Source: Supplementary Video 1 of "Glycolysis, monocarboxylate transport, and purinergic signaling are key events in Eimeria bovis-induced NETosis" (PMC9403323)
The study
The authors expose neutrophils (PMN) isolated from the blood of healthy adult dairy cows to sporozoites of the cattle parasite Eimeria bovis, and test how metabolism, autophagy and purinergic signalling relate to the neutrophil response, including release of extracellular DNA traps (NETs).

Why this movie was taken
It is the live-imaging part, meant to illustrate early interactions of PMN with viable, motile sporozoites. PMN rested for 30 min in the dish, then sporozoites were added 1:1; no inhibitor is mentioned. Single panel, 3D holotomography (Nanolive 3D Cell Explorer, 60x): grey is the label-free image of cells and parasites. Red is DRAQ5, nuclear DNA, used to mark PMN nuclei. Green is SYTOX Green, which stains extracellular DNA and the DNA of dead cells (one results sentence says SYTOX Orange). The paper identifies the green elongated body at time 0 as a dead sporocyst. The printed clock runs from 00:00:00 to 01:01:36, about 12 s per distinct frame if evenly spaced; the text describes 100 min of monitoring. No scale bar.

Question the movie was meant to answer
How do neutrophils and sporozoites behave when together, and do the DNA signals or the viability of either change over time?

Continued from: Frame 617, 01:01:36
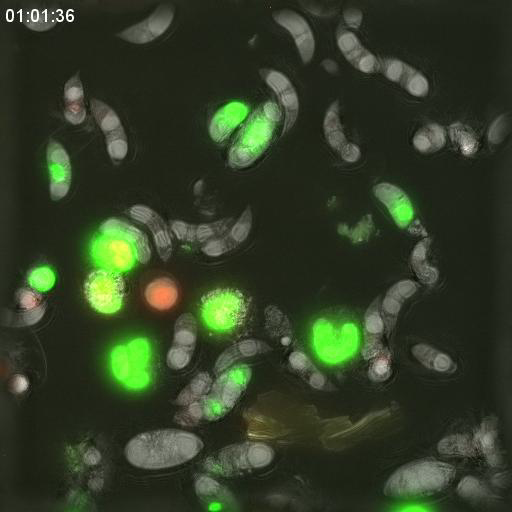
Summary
*Eimeria bovis* sporozoites glide on their own actin-myosin motor to find host cells, and neutrophils can answer with engulfment, granule release or NETs. Here the parasites supplied most of the early movement, gliding in, striking neutrophils and mostly leaving, while the neutrophils stayed in place. One sporozoite very probably entered the upper neutrophil within about 25 seconds (00:09:24–00:09:48), half emerged, then withdrew by about 00:18:00. The cell stayed about a quarter larger, and a curled sporozoite outline showed in it once it died. From about 00:07:12 in the central cell and 00:12:12 in the lower paired one, small granule-free lobes appeared; from 00:15:12 they were large and shifting, probably circulating blebs, without crawling or aiming at parasites.

Membranes then failed. Parasite bodies took up SYTOX from about 00:19:00, one of them clearly and away from neutrophils at 00:26:48–00:27:12. Three neutrophils began a very faint leak together near 00:30:00. The paired neutrophils failed by 00:36:00, the tapered one by 00:41:12, the lower-left by 00:46:00 and the central by 00:56:36. More sporozoites failed after 00:55:36. Others stayed unstained but glided less, mostly pivoting. Parasite products, dye load, light or culture stress could each contribute.

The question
Partly answered. The movie shows repeated, mostly brief contacts driven by parasites, one probable entry into a neutrophil, and no directed neutrophil crawling or visible trapping. Both DNA signals and viability change: DRAQ5-labelled neutrophils exclude SYTOX at 00:00:00 and 00:25:00, two are stained by 00:36:00, and all five followed in view are strongly stained by 01:01:36. Several sporozoites also become SYTOX-positive, while many remain unstained. SYTOX in these neutrophils stays in or close around the cells, and no extracellular strands appear, so NET release is not demonstrated. Early or thin NETs cannot be excluded, and diffuse SYTOX glows drifting out of focus (about 00:37:00–00:40:48 and 00:53:24–00:54:24) remain unidentified. Cause remains open: this single field has no parasite-free or low-light comparison, and the described monitoring continues beyond it.

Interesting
A sporozoite inside a neutrophil. The pinched, rapid entry without a pseudopod fits active invasion, and the parasite stayed SYTOX-poor about 25 minutes after its host failed. Bovine neutrophils are also reported to phagocytose these sporozoites [PMC7912269], so mode is a guess; I am fairly confident of entry, but a position beneath the cell is not excluded. Label the neutrophil membrane and block parasite or host actin separately.

Blebbing before death. The lower paired neutrophil's lobe circulated for about 20 minutes, vanished between 00:31:48 and 00:32:00, and SYTOX began rising by 00:32:12. Loss of pressure through a breached membrane, or cortical failure just before it, would both fit. Image actin, calcium and a small permeant dye, with and without myosin inhibition.

Leak together, rupture apart, with nuclear lobes retained. The tapered, lower-left and central neutrophils began staining near 00:30:00 but brightened steeply at about 00:40, 00:45 and 00:54, and the first two kept horseshoe or lobed nuclei. The upper cell failed within a minute without such a leak. This could mean a shared stress opening small pores before lytic death rather than typical NETosis. I am moderately confident; brightness saturates. Test gasdermin or MLKL inhibitors and light dose, and stain citrullinated histone and elastase.

Sporozoites failing without neutrophil contact. Dye settled in a compact, probably nuclear spot, while neighbours stayed intact. Contact killing is unlikely for these, but soluble neutrophil factors, excystation damage or light remain possible. Image sporozoites alone, in neutrophil-conditioned medium, and at several light doses, while tracking gliding before dye entry.

